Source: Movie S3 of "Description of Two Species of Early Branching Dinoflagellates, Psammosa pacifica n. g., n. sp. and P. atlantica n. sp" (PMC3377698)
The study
The authors isolate two new free-living, colourless, biflagellate protists of the genus Psammosa (alveolates) from intertidal beach sand in Canada. They describe them by light and electron microscopy, live behaviour and gene sequences.

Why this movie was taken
It is part of the basic description of living Psammosa pacifica, a species from Boundary Bay, British Columbia, grown in seawater medium with small stramenopile flagellates as prey. It is the high-magnification view of swimming; two companion movies show a resting cell and swimming at low magnification. Single panel, live wild-type cells, no treatment stated. The methods describe live imaging by differential interference contrast (DIC) on a compound microscope with a video camcorder. There is no fluorescent marker; the blue is background, not a stain. No clock, scale bar or label is seen in the first and last frames, and frame interval and playback speed are not stated. For size, the paper gives cells as 7–8 µm long and 4–5 µm wide. About half of the file's frames are repeats.

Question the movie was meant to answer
How does a living cell move, and what can be seen of its shape and flagella at high magnification?

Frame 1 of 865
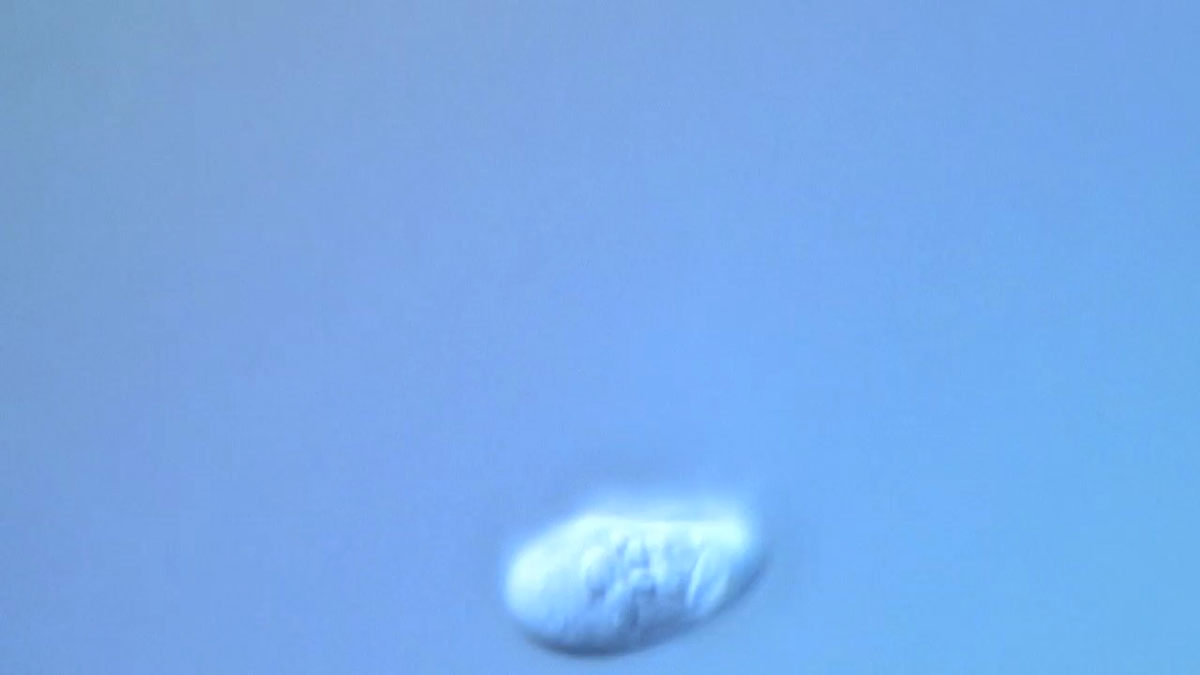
Psammosa pacifica is a free-living, colourless alveolate that hunts smaller flagellates in the water between sand grains, so swimming is probably how it meets its prey. Its engine is a pair of flagella. In eukaryotic flagella generally, dynein motors slide the axoneme's microtubule doublets past one another, and this sliding is converted into bending waves that push on the water. At this size viscosity dominates, so the cell should stop almost as soon as its flagella do. Alveolates typically have flattened membrane sacs and microtubules beneath the plasma membrane, which can keep the body's shape under this load. The movie asks how beating by two flagella moves and turns such a body.

Here a single cell lies in open medium with no prey beside it. Its body is about twice as long as wide, smoothly rounded at one end and more angular at the other, with one flank nearly straight; that asymmetry could help make it roll or curve as it swims. Granules and rounded inclusions, perhaps food vacuoles or reserves, crowd the middle and the angular end, while the rounded end looks smoother. Neither flagellum is resolved. The haze along the straight flank could be a fast-beating flagellum or simply an out-of-focus cell edge, and one frame cannot establish swimming or which end leads.

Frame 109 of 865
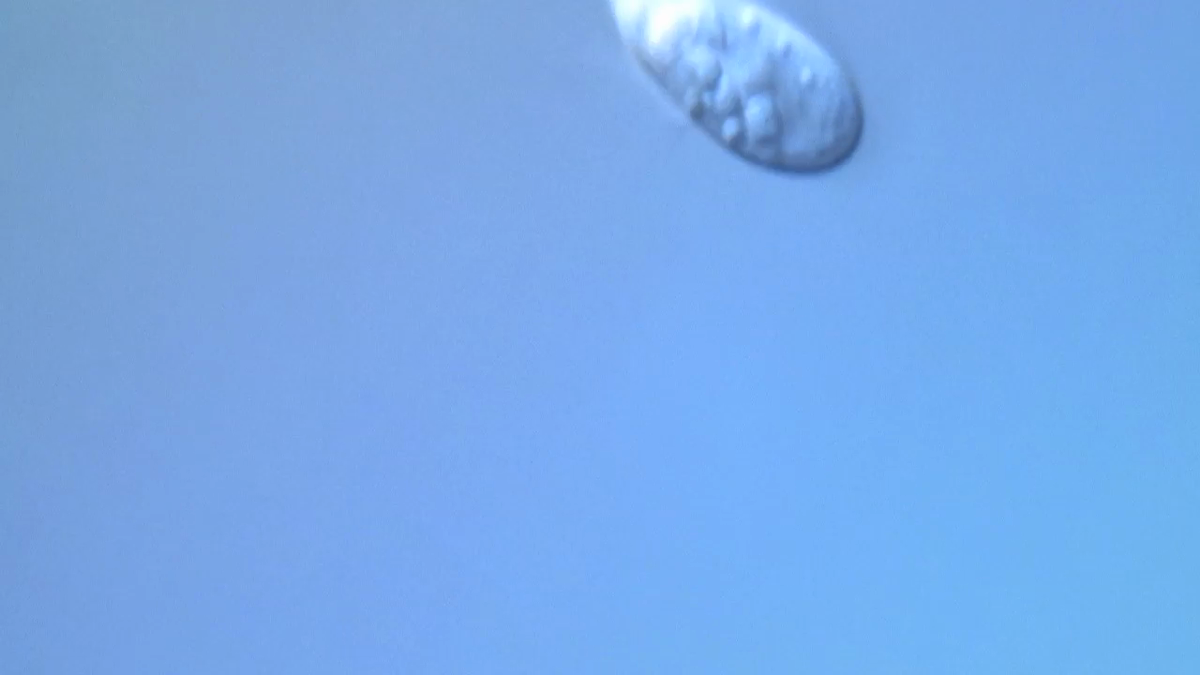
Psammosa swims with its smoother, rounded end leading and turns clockwise in steps, not smoothly. It swings from leftward to upward, holds that heading for about 20 frames, swings to up and right and holds again; a third swing takes it briefly out of view, and it returns heading obliquely down. In the swing seen whole it advances more than twice as fast as in the stretch before, so thrust or drag probably changes within a repeating cycle. Stage movement could shift the path but not reorient the cell.

The cycle is probably a roll about the long axis. While the heading holds, a notch behind the rounded end, fanned with fine curved lines, lies on the right flank, the same side as a bright rear inclusion; during the swing a broad face hides it. Alternating slender and broad profiles fit a somewhat flattened body. Two flagella insert below the apex on the ventral side of this species [PMC3879320], so the notch is probably that insertion and the lines a beating flagellum. A very faint thread beyond the rear at moments could be the other flagellum.

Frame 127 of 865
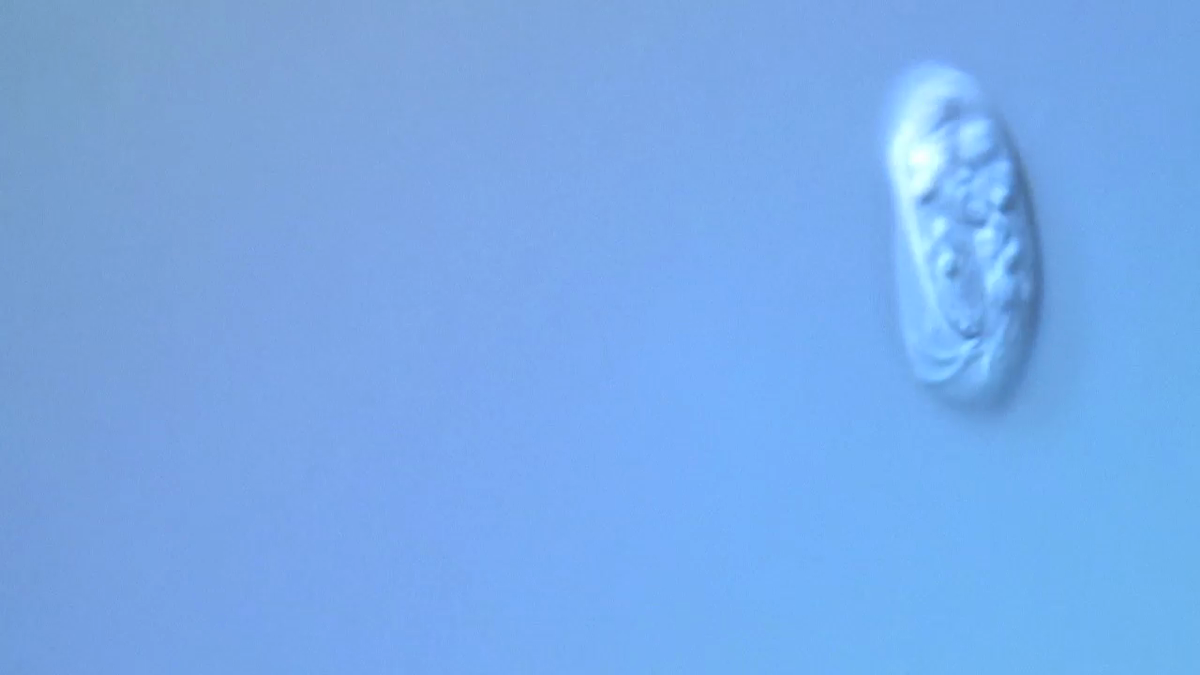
Psammosa makes another clockwise swing, from a diagonal heading to almost straight down, covering over half a body length in about eight frames, and then holds its heading while moving more slowly. Meanwhile its body goes from broad to slender and back to intermediate width, and different sets of inclusions come into view. This strengthens the case for rolling about the long axis of a flattened body, since organelles are unlikely to rearrange so completely in so few frames, although focus also shifts.

The notch appears in profile on the left flank, with a fine projection, as the swing ends; the flank then becomes smooth, and fine curved lines fan across the face toward the right flank. The swing and the roll therefore seem to be linked. A longer contour runs along the body beside a clear margin. It could be the edge of a groove where flagella emerge, a flagellum lying against the cell, or a subcortical structure. A flagellar depression on one side would put thrust off the long axis, fitting the turning, but no beating flagellum can be followed.

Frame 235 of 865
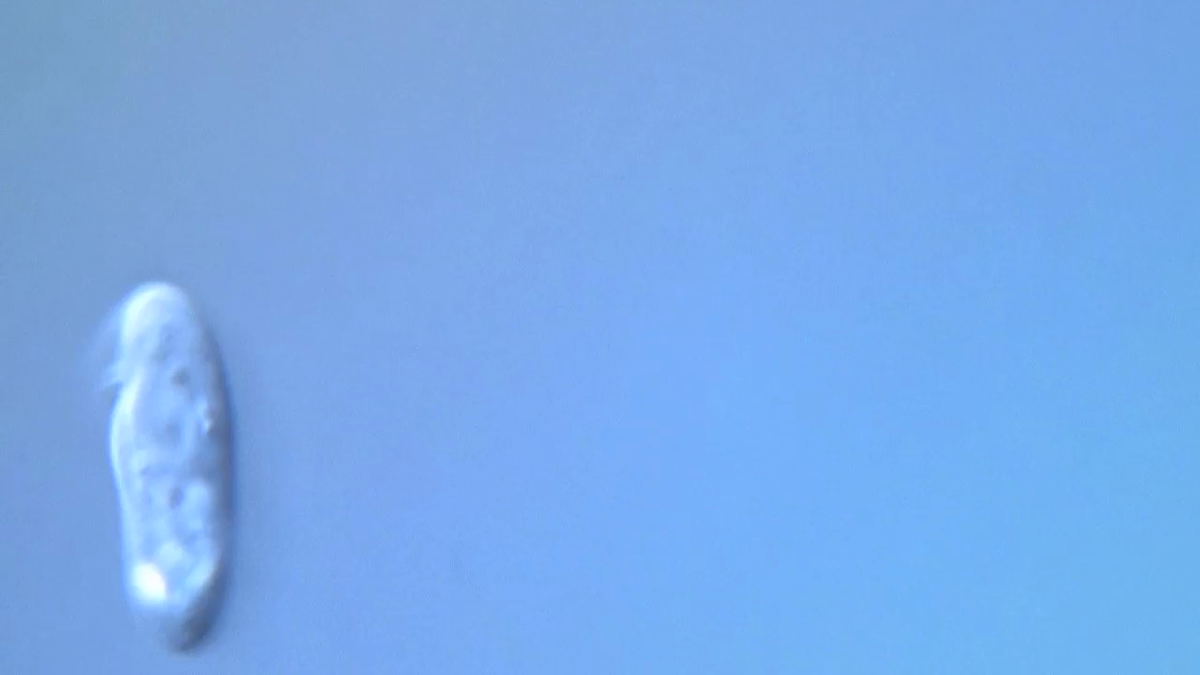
Psammosa probably completes the far side of a clockwise loop outside the view. The cell rolls on, swings again from downward toward down and left, and slides out along the edge of the view; after about 40 frames a similar cell returns farther along, heading up and left with its rounded end again in front. It then swings quickly to nearly straight up. Down, across and up is the same direction of turn as before, and each visible turn is again a short, fast swing between straighter, slower stretches. Because the cell was out of sight, its identity and the path between are inferred, and stage movement may contribute.

The returning cell shows a slender profile with a clear notch on the left flank just behind the rounded tip, as at the end of the previous swing. Faint, blurred strands extend from this notch into the medium. They are probably beating flagella emerging from a subapical depression, though a cortical flap or adhering material remains possible. Thrust from one side near the front could both move and turn the cell; the strands cannot yet be assigned to one flagellum or two.

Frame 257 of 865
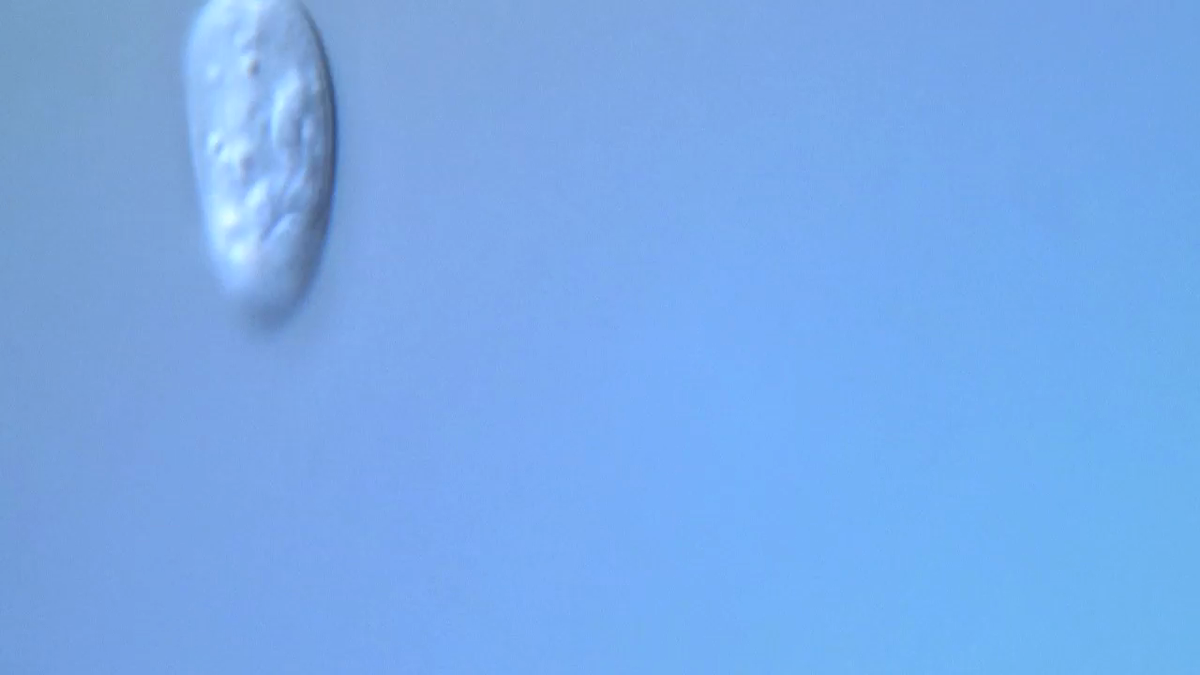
Psammosa rolls about its long axis as it swims forward, rounded end first, advancing nearly one body length. The subapical notch lies on the left flank, disappears while another face is in view, then reappears on the right with fine strands projecting from it. The bright inclusion near the rear also changes sides. A rigid body turning roughly half a revolution explains both changes better than flexing or organelle movement. The body then shows a pointed rear and, finally, another broad face, so it probably keeps rolling.

The strands stay with the notch, strengthening the case that flagella emerge there. A very faint, fine line briefly extends beyond the pointed rear as well, and could be a second flagellum trailing back.

The last of the swing ends as the notch leaves the left flank; the heading then holds to within a few degrees, drifting slightly back, while the notch crosses to the right. Turning is therefore confined to part of each roll. Body-fixed, off-axis thrust alone would favour a helix with no net turn, so something must make the two halves of the roll unequal, perhaps drag near the glass or a change in beating.

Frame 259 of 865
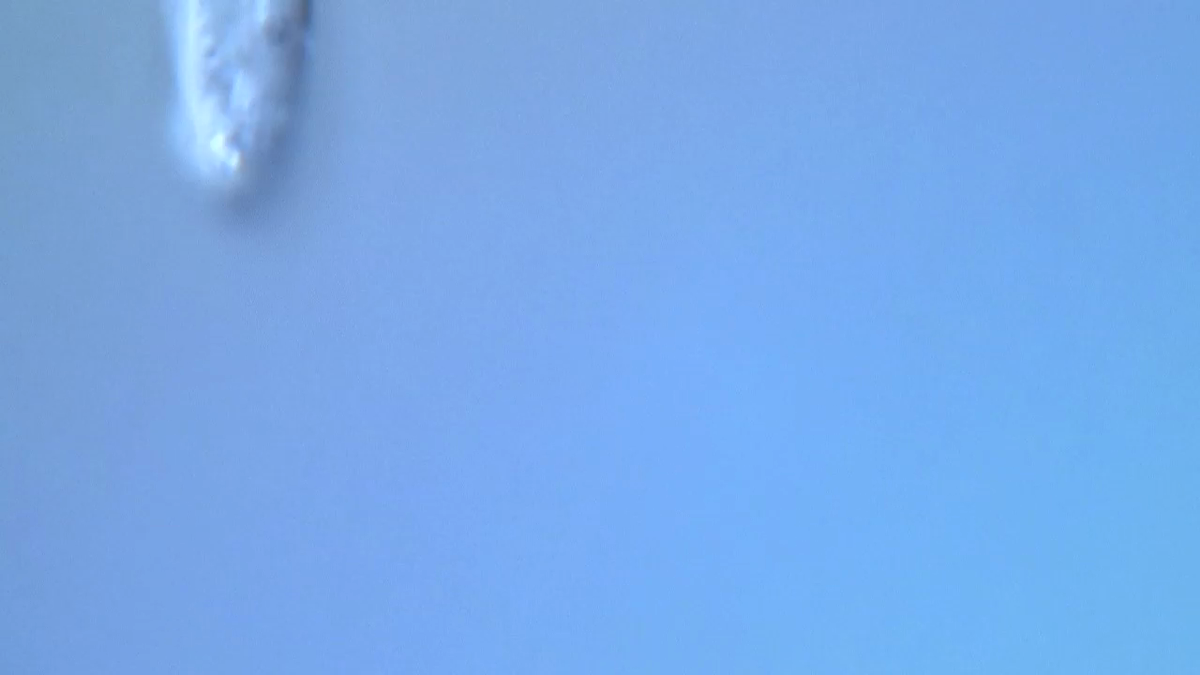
Psammosa carries on forward and leaves the view leading end first, its rear advancing by roughly a third to two-fifths of a body length, or about 3 µm if the cell is of typical size. That is several times the average step of the preceding stretch. Earlier clockwise swings also began with a sudden fast, blurred step just after a broad face came into view, so this is probably the start of the next swing in the rolling cycle. Stage movement or unevenly repeated frames could exaggerate one step, but are less likely to recur at the same stage of each roll.

The rear also looks different: the smooth, obliquely lined surface gives way to a cluster of bright inclusions close to the tip. The cell has probably rolled further or tilted, but the outline blurs while these inclusions sharpen, so some of the change is a shift in focal depth. The heading has changed little yet.

No strand shows behind the rear tip here, but one was faintly visible just before, so a thin trailing flagellum is easily lost when it leaves focus. The notch is out of sight.

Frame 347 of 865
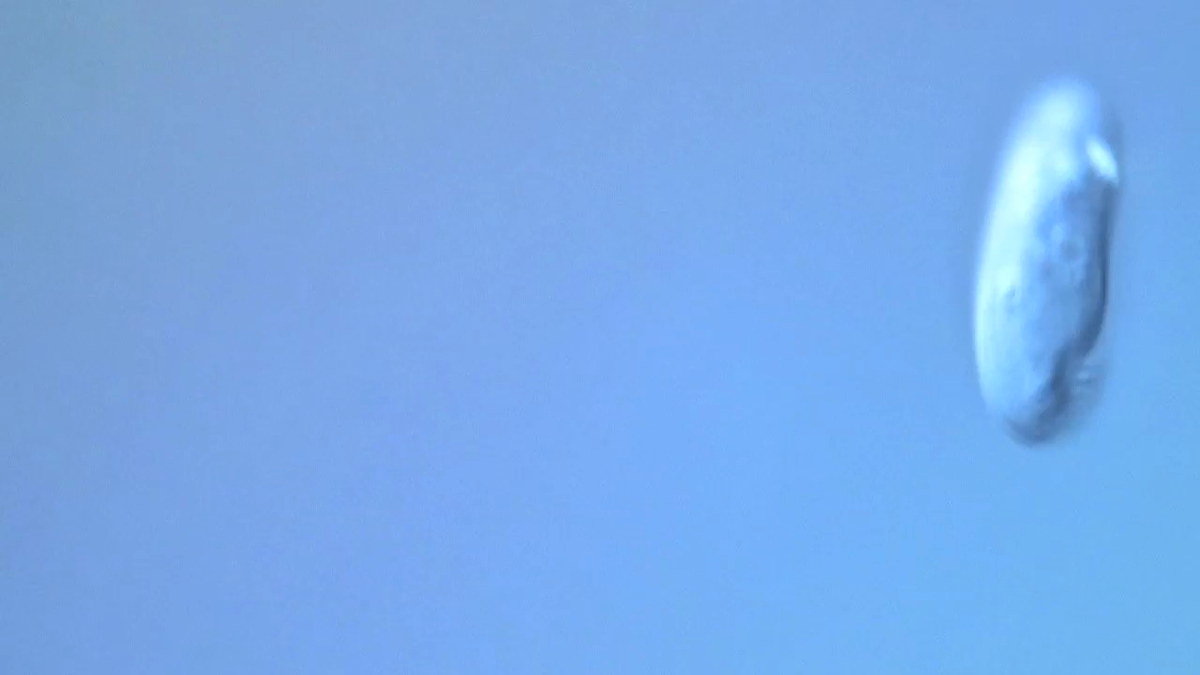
Psammosa probably completes another clockwise half-loop out of view. The cell left heading up, and a similar cell re-enters about two body lengths to the side after about 60 frames, heading down with its rounded end again in front. The absence is about long enough for a semicircle joining the two paths, which supports one cell swimming without a pause, though identity and stage movement remain uncertain.

On return the subapical notch first lies on the right flank with fine strands, and the cell moves slowly on a steady heading. A broad face hides the notch, and the cell then lunges, swinging clockwise from obliquely down to straight down as the notch emerges on the left with a blurred tuft. It has probably rolled about half a turn. This repeats the earlier order, so the turning bias seems tied to one phase of the roll. In other microswimmers, rolling near a surface can produce a steady turn through uneven drag; here the coverslip or slide may do so, or the flagella may push differently as they face it. The profile is now slender and slightly bean-shaped, fitting a flattened body seen edge-on.

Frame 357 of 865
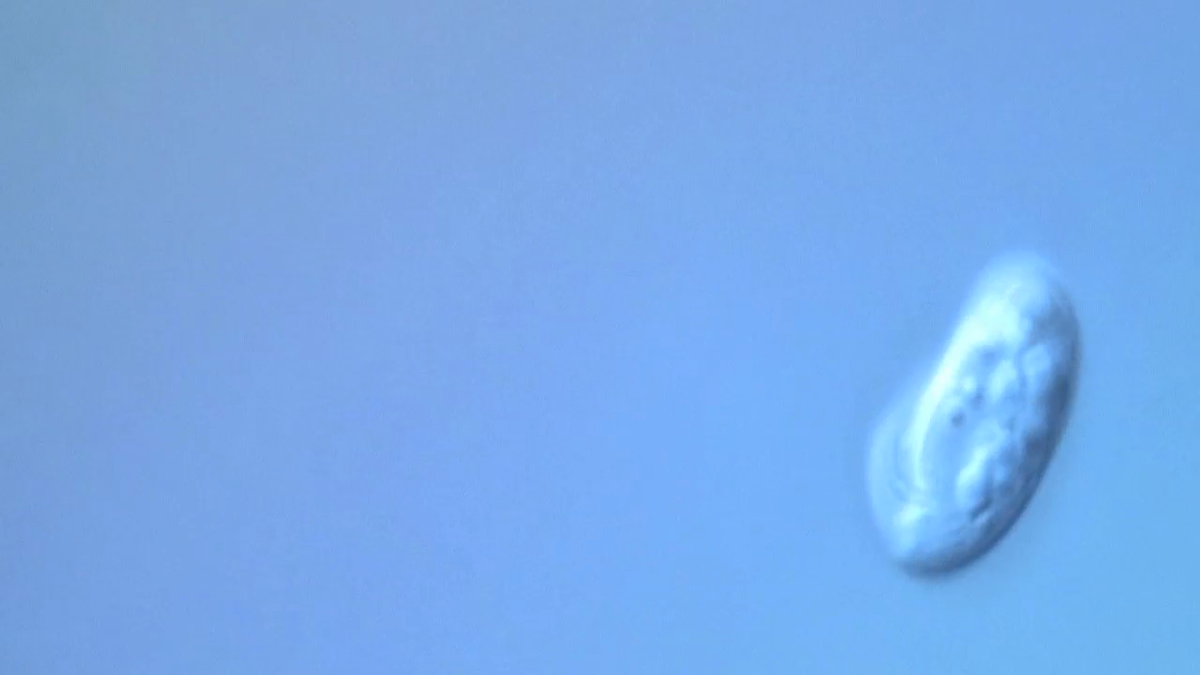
Psammosa finishes its clockwise swing, from straight down to a diagonal, within the first few frames, then holds that heading and slows as it rolls from its narrow edge onto a broad face; it covers about half a body length in all. A thin line trails straight back from the rear tip as the swing ends, then swings out to the left flank as a fine, curved thread. It is probably a flagellum: in the authors' companion movie of a resting cell, a similar long thread is labelled as the posterior flagellum.

The body widens, and both the subapical notch and the bright inclusion near the rear leave the left flank together. That fits a roll of roughly a quarter turn or more by a largely rigid, flattened cell better than a change of shape.

A curved ridge then appears along the front half, separating the granular body from a clear lobe on the right flank. The lobe ends at a shallow shoulder and is probably the thin rim of a flagellar depression at another depth. Fine curved lines inside it could be the other flagellum in several positions, or cortical folds. This makes a groove likelier than a simple notch.

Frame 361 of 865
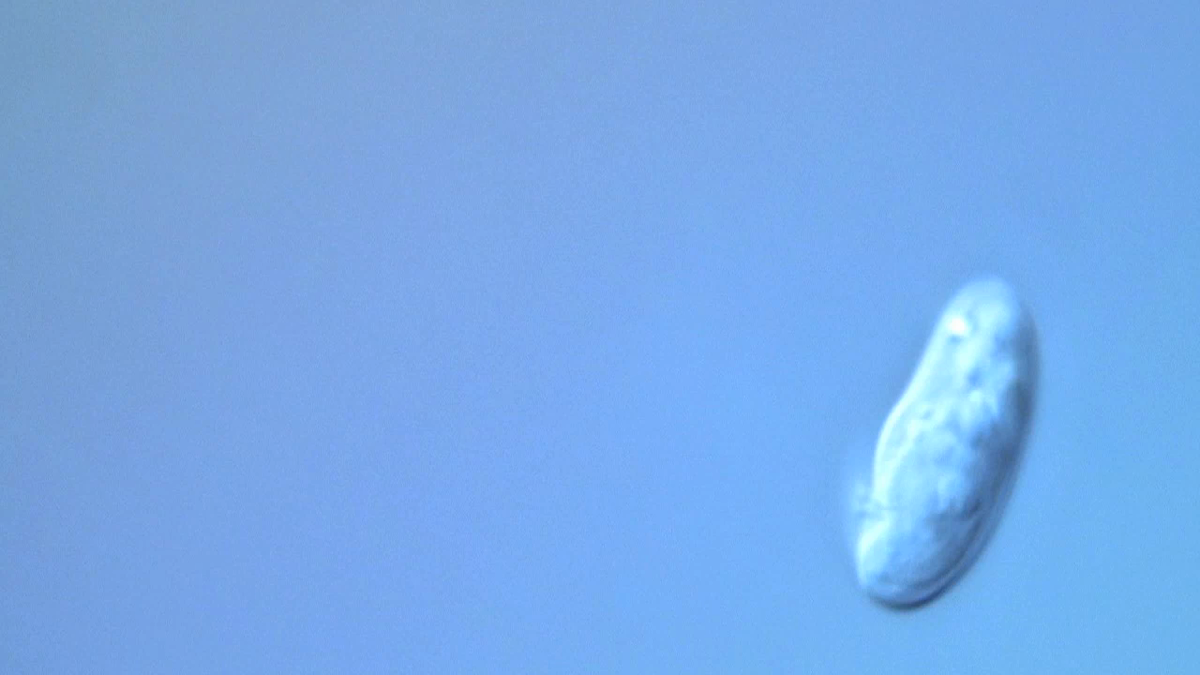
Psammosa keeps rolling, and the region seen obliquely as a clear lobe now turns into profile as the subapical notch. The lobe fades, the ridge that bounded it becomes the body's edge, and a small blurred tuft remains at the notch. The body narrows, and the bright inclusion near the rear reappears on the same flank as the notch. These two left the opposite flank together, so their joint return fits about half a turn by a rigid body. The lobe was therefore probably part of the flagellar depression, its thin rim or the space swept by a beating flagellum; focus also changes.

A faint line briefly runs from the notch across the front of the body. It could be a groove edge or a flagellum lying across the face.

The cell advances only about a seventh of a body length, drifting slightly toward the notch side of its own axis. Sideways thrust, a helical path or stage movement could cause this.

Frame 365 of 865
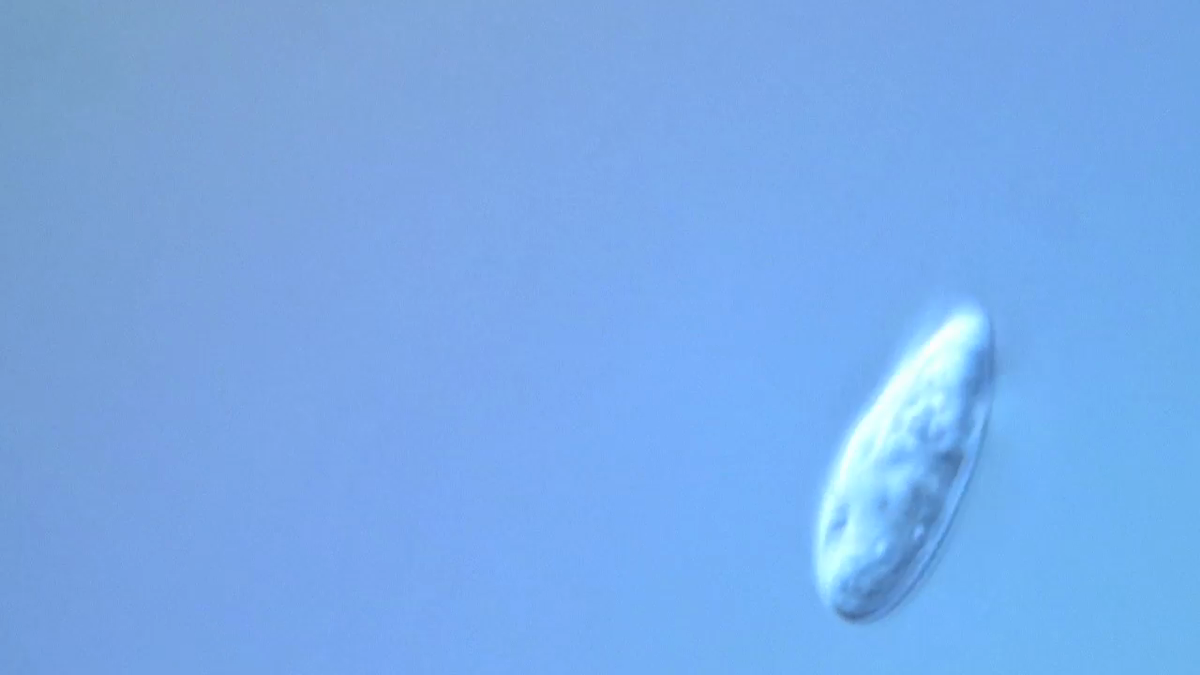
Psammosa rolls a little further, carrying the subapical notch from the body's edge onto the face in view. The notch loses its blurred tuft in profile, shrinks to a shallow dimple, and then appears as a small dark oval just inside the same flank. A hollow that stays visible as it leaves the outline is best explained as a real pit, strengthening the case for a flagellar depression, although a vacuole or other inclusion nearby could look similar. Its earlier disappearance behind a smooth face and this return fit continued rolling in one direction, without proving it.

The bright rear inclusion fades and the rear tapers, as expected if a flattened, asymmetric body also tilts. Along the flank opposite the pit, a fine line now borders a clear margin. It could be a thin cortical edge or a flagellum lying back along the body; focus also changes.

The cell moves only about an eighth of a body length, again drifting toward the pit side, with a slight clockwise turn. That fits off-axis thrust, but stage movement could contribute.

